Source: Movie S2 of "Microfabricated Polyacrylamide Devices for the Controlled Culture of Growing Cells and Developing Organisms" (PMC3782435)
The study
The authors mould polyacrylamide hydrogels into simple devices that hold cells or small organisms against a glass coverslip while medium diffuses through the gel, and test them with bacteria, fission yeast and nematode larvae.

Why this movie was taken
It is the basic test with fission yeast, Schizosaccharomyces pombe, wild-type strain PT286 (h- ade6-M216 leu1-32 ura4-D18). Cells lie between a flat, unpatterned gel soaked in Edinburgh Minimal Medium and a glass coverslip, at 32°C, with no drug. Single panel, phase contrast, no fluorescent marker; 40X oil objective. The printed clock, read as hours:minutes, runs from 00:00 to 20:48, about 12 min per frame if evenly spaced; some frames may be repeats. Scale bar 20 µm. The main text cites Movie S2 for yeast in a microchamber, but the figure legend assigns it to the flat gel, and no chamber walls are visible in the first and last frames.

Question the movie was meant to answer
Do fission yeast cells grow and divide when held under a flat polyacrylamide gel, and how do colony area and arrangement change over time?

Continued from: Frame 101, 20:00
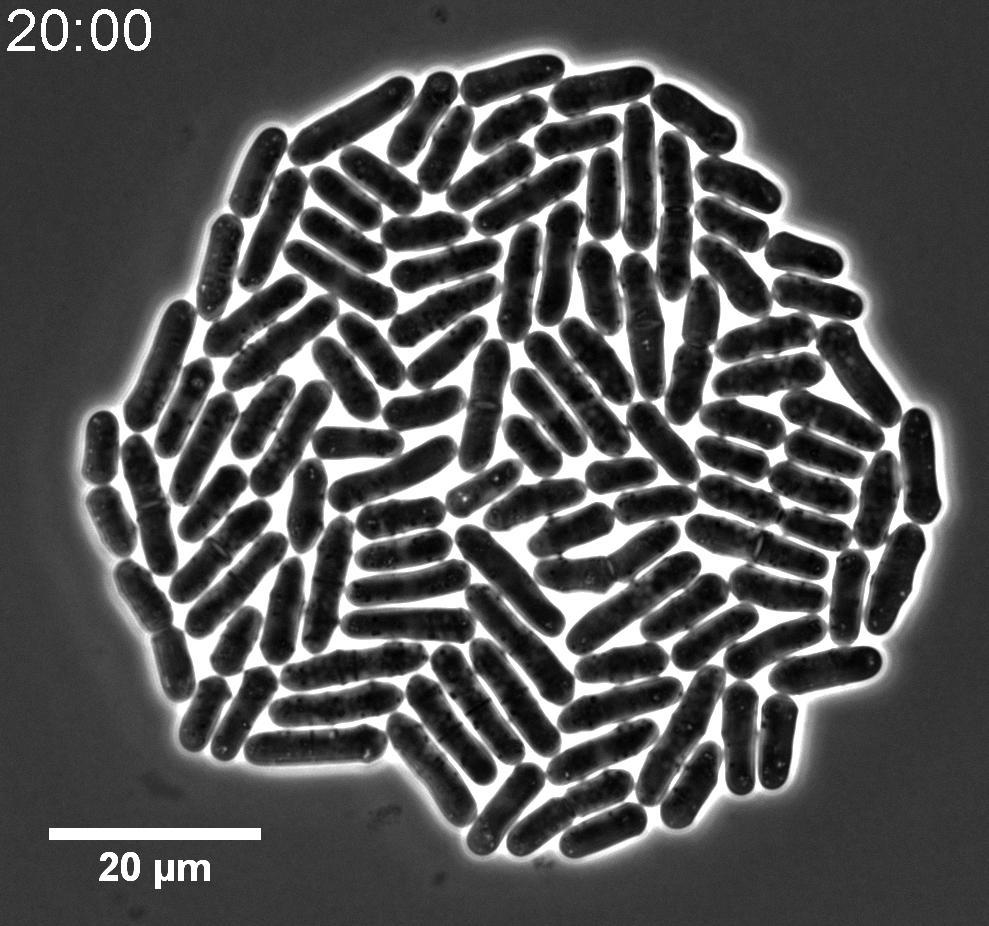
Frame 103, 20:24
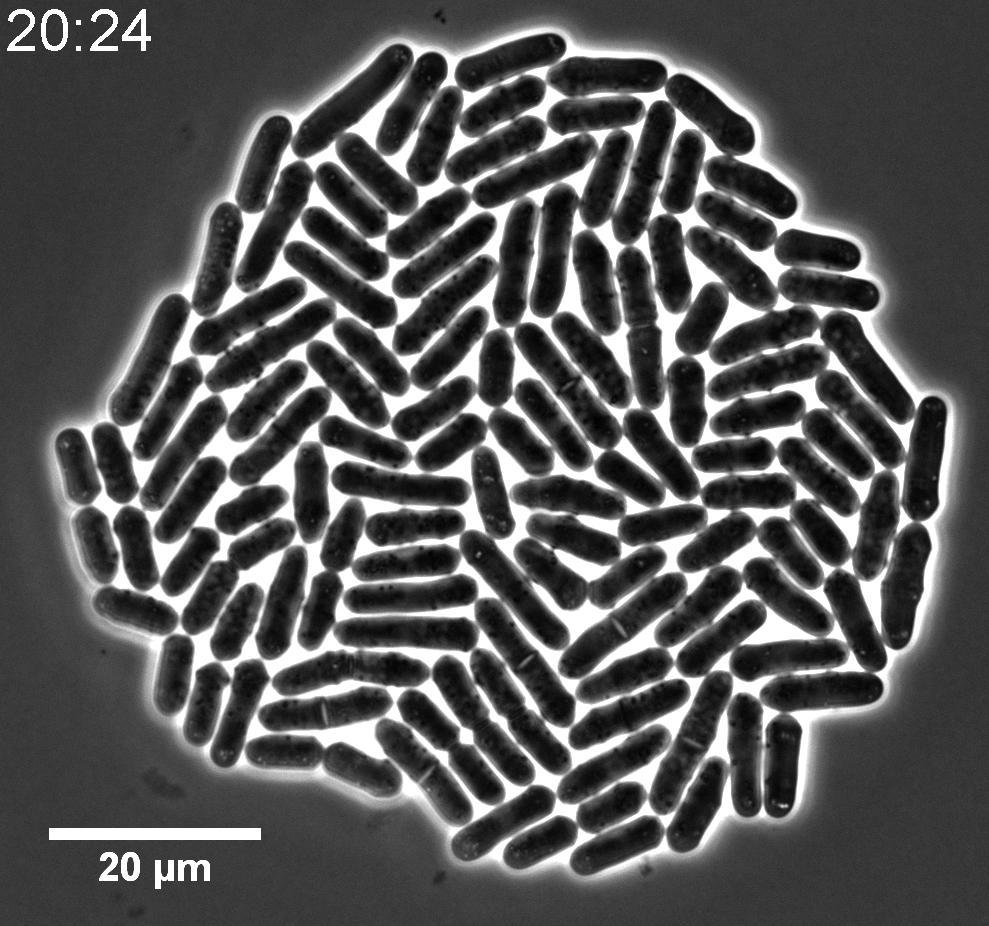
The colony keeps its burst of cytokinesis going, with about 12 divisions taking it from roughly 118 to 130 cells. Four or so come by 20:12, including the fourth of the right-hand rods, and the rest by 20:24. Three side-by-side mothers in the left interior all part between 20:12 and 20:24, which again probably reflects similar birth times. Two lower neighbours are so far only deeply notched. About seven other cells carry septa, some well inside the colony, so neither crowding nor the gel has yet stopped the cycle.

In the centre, a rod levels out and opens a gap by 20:12. The septated mother beside it then divides, and her lower daughter swings in to fill the gap by 20:24. The short cell with bright inclusions turns nearly upright but gains little length, so neighbours probably levered it round. On the right, fresh daughters tilt out of their parallel rank. Divisions and pivots at the left push that edge outward, widening the colony from about 81 to 84 µm.

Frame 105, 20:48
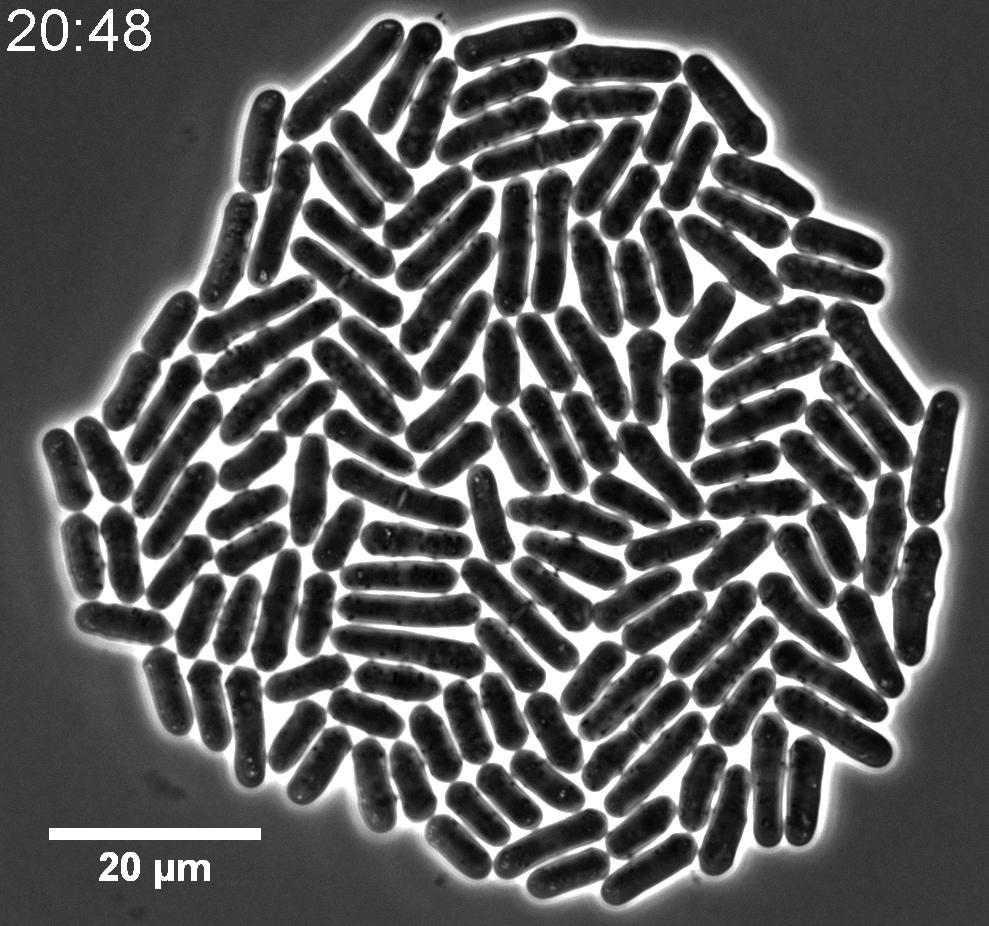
The colony carries its burst of cytokinesis to the movie's end, with about 11 divisions raising the count from 130 to roughly 141. All eight clearly septated mothers, interior and peripheral, part by 20:36. Three more show septa only then and divide by 20:48, so septum digestion stays quick. Five others carry septa, one beginning to notch, while the bright-inclusion cell gains only slightly, to about 9 µm.

Two cells becoming about 141 means roughly six doublings, averaging about 3.4 h. That is slower than a leading right-edge lineage, which divided seven times at intervals averaging about 2.8 h, as slow lineages would cause, but the average over the second half is about 3.2 h, so the gel imposes no visible slowdown.

Along the lower edge, new daughters swing apart by 20:36 and neighbours tip parallel, filling a notch; two right-edge rods tilt later. These pushes lengthen the colony from about 79 to 84 µm, widening it to about 86–87 µm, still largely single-layered and locally aligned in patches without one shared direction.

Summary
Each fission yeast cell elongates at near-constant width, builds a septum across its middle, and splits into two daughters. From other work, turgor and polarized wall synthesis drive this elongation, and septum digestion frees the daughters. Here two founders about 11 µm long divided by roughly 02:36. There were eight cells by about 06:00, 23 at 13:00, about 49 at 16:12, 87 at 19:00 and roughly 141 at 20:48. Most mothers divided at about 12–16 µm. A leading right-edge lineage divided seven times between 02:00 and 18:48, about every 2.8 h, and waves of cytokinesis recurred, notably at 10:24–11:36 (fourth round), 13:00–15:00 (fifth), 16:00–18:00 (sixth) and after 19:00 (mostly seventh). One sister pair stalled at about 8 µm from about 06:00, then divided by 13:00 and 16:12, and the descendants kept growing.

Daughters hinged at their shared new ends, swung apart and levered their neighbours. Turgor probably powered these pivots, while growth and contact packed the cells side by side. The initial chevron became a compact, largely single-layered disc of locally aligned patches.

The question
Yes: the cells grow and divide throughout, in the interior as well as at the edge. The movie answers this clearly for one colony. Its outlined area, gaps included, measures about 70 µm² at 00:00, 1,000 at 13:00, 1,950 at 16:12, 3,500 at 19:00 and 5,050 at 20:48. Over the second half, area doubles about every 3.3 h and cell number about every 3.2 h, so the two rise together, as sideways growth in one layer predicts. Arrangement changes from a parallel pair to a gapped patch (13:00), then to a rounder colony of differently oriented ranks (19:00, 20:48). Without replicates or a gel-free control, it only partly shows whether the gel slows growth; I saw no progressive slowdown.

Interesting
1. Two sisters stalled together, then recovered. One produced daughters under 5 µm, which divided by 19:12 and 19:48; at each of these divisions, bright inclusions went mainly to one daughter. Inherited, repairable damage is plausible, but its cause is unknown. In other work, Hsp104 aggregates in this species neither lengthened the generation nor triggered death, and after brief oxidative stress only the first generation was markedly slow (PMC5478097), so the inclusions may mark the stress rather than cause the delay. I am confident of the delay, less so of inclusion inheritance. Nuclear, vacuole and Hsp104 aggregate markers, followed across many lineages, would test this.

2. Neighbouring mothers often divided within 12–24 minutes of each other. The four right-hand rods around 20:00 came from four different mothers that had divided between 17:00 and 17:24, so similar birth times and a steady cycle suffice, without signalling. I traced only a few lineages. Full tracking could compare close relatives with unrelated neighbours at matched distances and birth times.

3. Separation caused sudden rotations, so division may fluidize the packed colony, opening and closing gaps. I am confident of the timing, moderately of the mechanism. Septum-digestion mutants such as *eng1Δ* or *agn1Δ*, altered gel stiffness and faster imaging would test it.

